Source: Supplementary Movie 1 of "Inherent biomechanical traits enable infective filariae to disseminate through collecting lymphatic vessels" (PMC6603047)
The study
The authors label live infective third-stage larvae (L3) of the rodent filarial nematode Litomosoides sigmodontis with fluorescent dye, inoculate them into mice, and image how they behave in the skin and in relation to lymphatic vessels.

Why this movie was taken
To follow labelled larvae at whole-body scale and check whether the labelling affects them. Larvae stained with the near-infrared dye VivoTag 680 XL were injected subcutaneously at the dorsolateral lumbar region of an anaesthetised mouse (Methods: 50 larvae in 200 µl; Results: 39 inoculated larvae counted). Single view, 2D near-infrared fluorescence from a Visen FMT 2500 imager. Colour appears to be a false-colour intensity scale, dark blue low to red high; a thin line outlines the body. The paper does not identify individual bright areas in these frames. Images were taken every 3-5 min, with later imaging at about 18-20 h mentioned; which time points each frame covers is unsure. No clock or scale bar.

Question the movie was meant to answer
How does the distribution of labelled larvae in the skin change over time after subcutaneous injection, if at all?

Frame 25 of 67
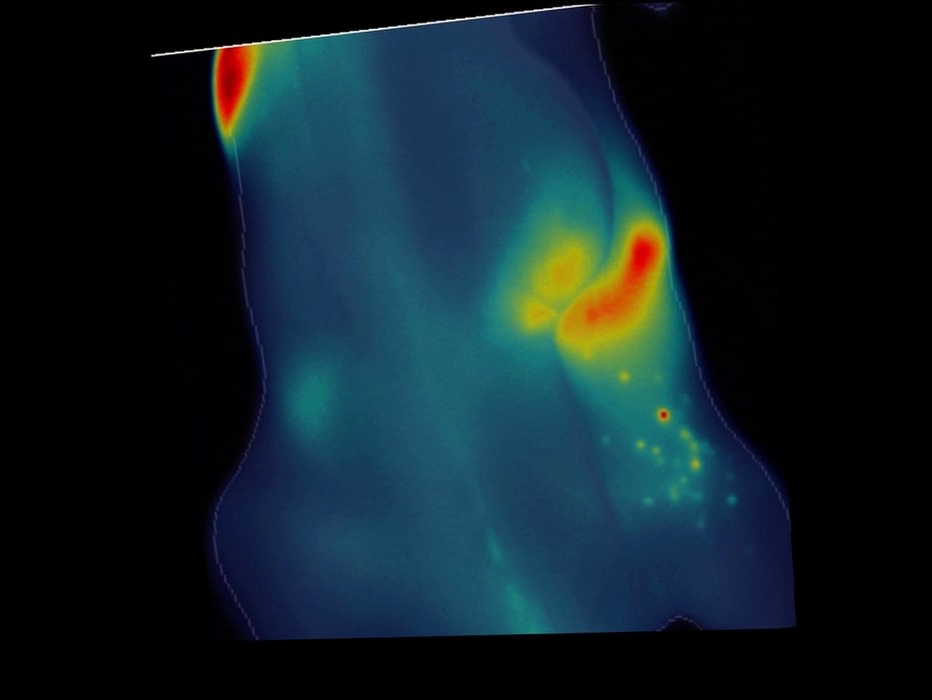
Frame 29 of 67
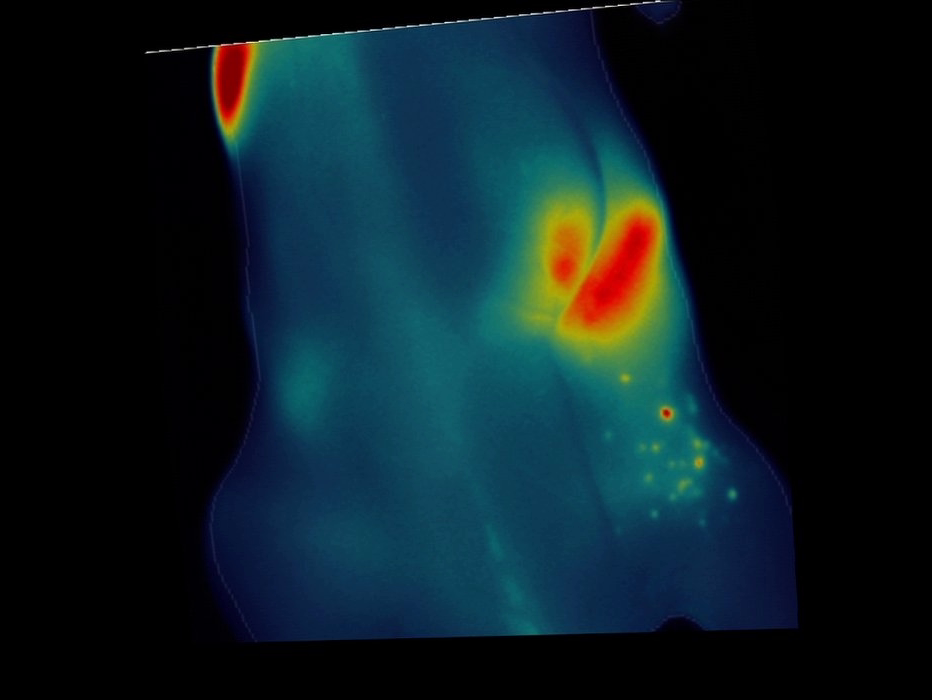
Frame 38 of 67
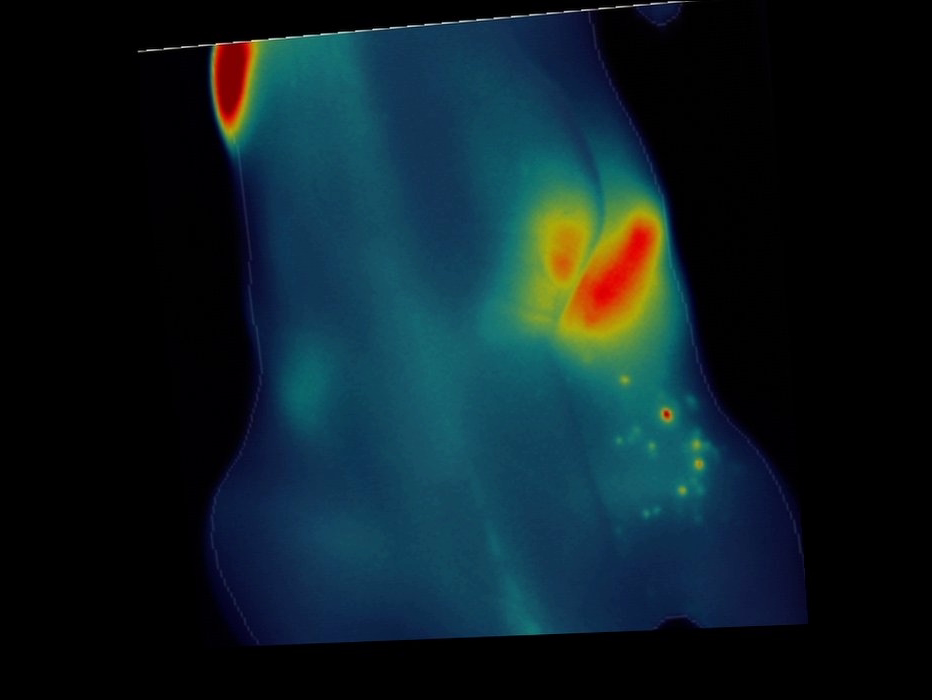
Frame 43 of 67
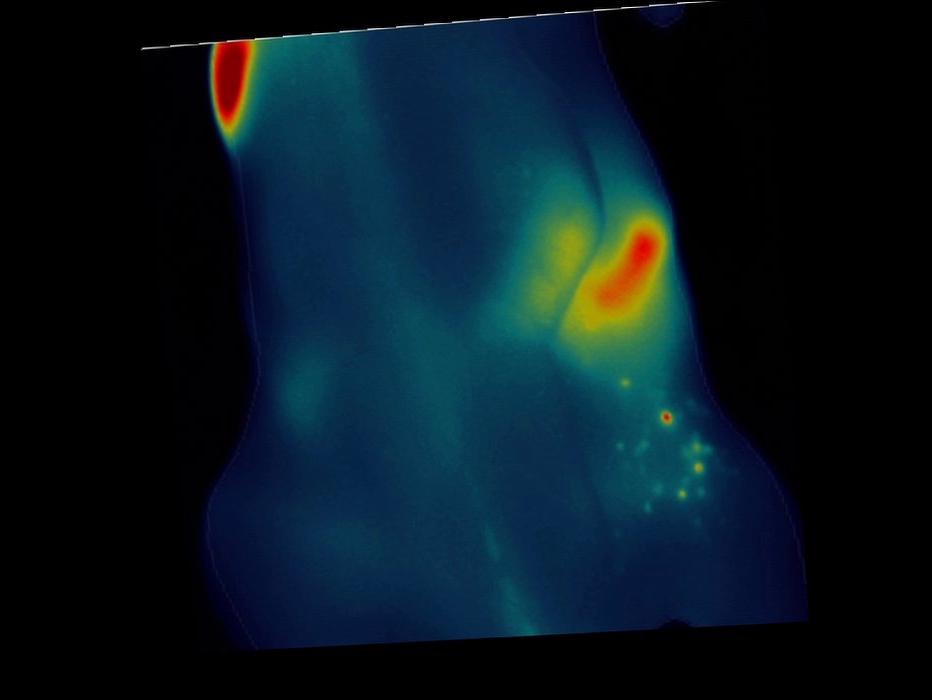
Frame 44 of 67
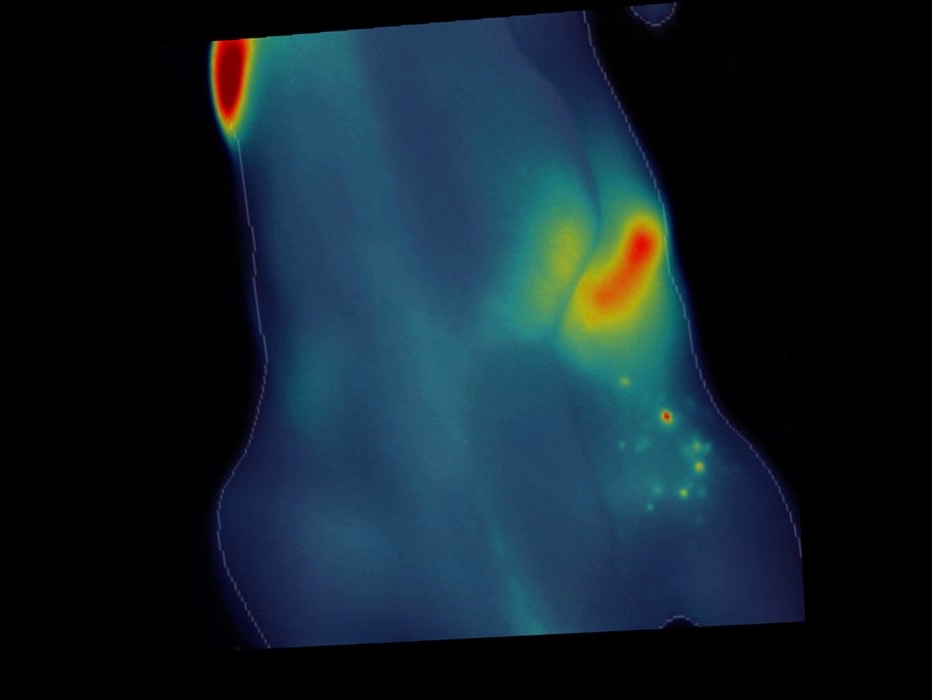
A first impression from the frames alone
The brightest larval points stay still while mainly the fainter ones move. After the lead focus stops, it, the point ahead of it and the brightest flank points hold almost the same places for about 40 frames. Most later excursions, reversals and disappearances involve faint or middling points on the midline and tailward sides. The notes describe each movement but not this split by brightness. Bright points could be tangled groups that cannot travel together, damaged worms that took up more dye, or shallow worms in dense dermis while dimmer, deeper worms crawl in looser tissue. Heavy labelling impairing movement would bear directly on the aim of the movie. Against a strict rule, the lead focus itself moved earlier and one fairly bright tailward neighbour also moved. Small movements within a saturated spot would be hidden.

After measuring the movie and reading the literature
Bright worm spots mostly stay; not a rule
In one mouse, five of six bright spots of labelled worms were still in place 20 to 33 frames after frame 30 while most fainter spots had moved or gone, but the difference depends on the starting frame and disappears in most comparisons within the same strip of skin, so it does not show that dye slows worms.

Filarial larvae labelled with a near-infrared dye were injected under the skin of one mouse. The first reader proposed that bright spots stay still and faint ones move. The decisive tests come out mixed.

First, what speaks against it. By object, 5 of 6 bright spots and 1 of 9 localisable dim spots remained from frame 30 to 50, but from frame 25 to 45 it was 3 of 6 and 3 of 11. Compared within the flank strip alone, bright and dim spots did not differ at the main setting in any of five windows. On the midline there are almost no bright spots to compare. Brightness and place cannot be separated here. The brightest spot itself moved about 39 px in frames 21-23 while most neighbours moved only a few pixels, another bright spot moved and was lost, and some faint flank spots stayed.

What holds is narrower. Four bright spots were linked through all 41 frames from 23 to 63, also when drift was corrected from dim points only. From frame 30 to 63, 5 of 6 bright and 2 of 9 dim spots stayed. Synthetic still spots show that poor localisation does not explain this, except perhaps for the faintest.

The cause is untested. An ordinary reading is likeliest: early frames show a saturated line of inoculum that breaks into the later foci, so bright spots may be overlapping or trapped larvae left there. Spot width gives no support, since all spots are equally blurred, and brightness comes from an uncalibrated display. Dead, more heavily stained larvae, skin position, and normal pauses of living larvae (the paper plots bursts and lags) remain open. Impairment by dye has no support beyond the association, and the travelling brightest spot speaks against it as a rule.

The paper says labelling was uniform and that up to 10 of 39 larvae died or were trapped at the site. The nearest paper, PMC6978462, reports that injured and dying larvae stain more, after a harsher chemistry. Left as new is only a small count in one mouse. The figure of this experiment, Supplementary Fig. 1, was not available.

Other movies do not settle it: similar by eye in 2 of 5, one of them in another kind of nematode, against in 1 of 5, and not testable in 2. Raw intensities and resolved larvae with a viability check would decide.

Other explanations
1. Place or depth (flank against midline), about 0.2. For: 0.62 against 0.04 pooled persistence of dim points; within-flank brightness tests mostly null. Against: dim flank points were also lost in some windows (1/5 kept for 30->50); counts too small to accept the null; no depth data.
2. Dead or injured larvae that stained more, about 0.15. For: PMC6978462 says injured and dying larvae labelled more intensely; possible 20 h retention. Against: that followed a toxic S-4FB treatment; this paper calls labelling uniform; the lead moved.
3. Live larvae in a normal lag of stop-and-go migration, with brightness due to coiling or depth, about 0.1. For: Fig. 2b, lead jump then stop. Against: bright points stay over 33 frames at 3-5 min; one tracked larva in the paper.
4. Heavy labelling slows living larvae, about 0.03. Against: the brightest object moved; papers report no immediate effect. Needs brightness sorted before injection: cannot be run.
5. Small-sample or tracking effect only, about 0.02 for all of it, more for the faintest points: start-frame dependence, synthetic recovery 76% at D 0.021.

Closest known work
PMC6978462 (opened, passages read): nearest. Same species and lab topic; injured and dying larvae stain more and are immotile; labelled live larvae swarm; about half remain at an ear site at 3 h. Differs: the bright dying larvae followed another chemistry, and nothing is tracked against brightness. PMC6603047 (source, opened, passages read): trapping at the injection site and stop-and-go migration (Fig. 2b); differs in not linking either to brightness. PMC8406770 and PMC5438187: search openings only, not opened. What is left as new: only a small, confounded count in one mouse that bright spots persist more often than faint ones.

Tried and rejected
Body-scale phase correlation (insensitive sideways or dominated by the lead). Long tracks alone (moving dim points break up). Pooled persistence as significance (repeated points; replaced by object counts). My first claim that brightness predicts persistence within the flank (AUC 0.56-1.0): not upheld by location-matched counts. Whole-skin shift as cause of the lead jump: rejected, neighbours moved little. Spot width as clump test: uninformative. Movie 2 segmentation: weak, merged regions.

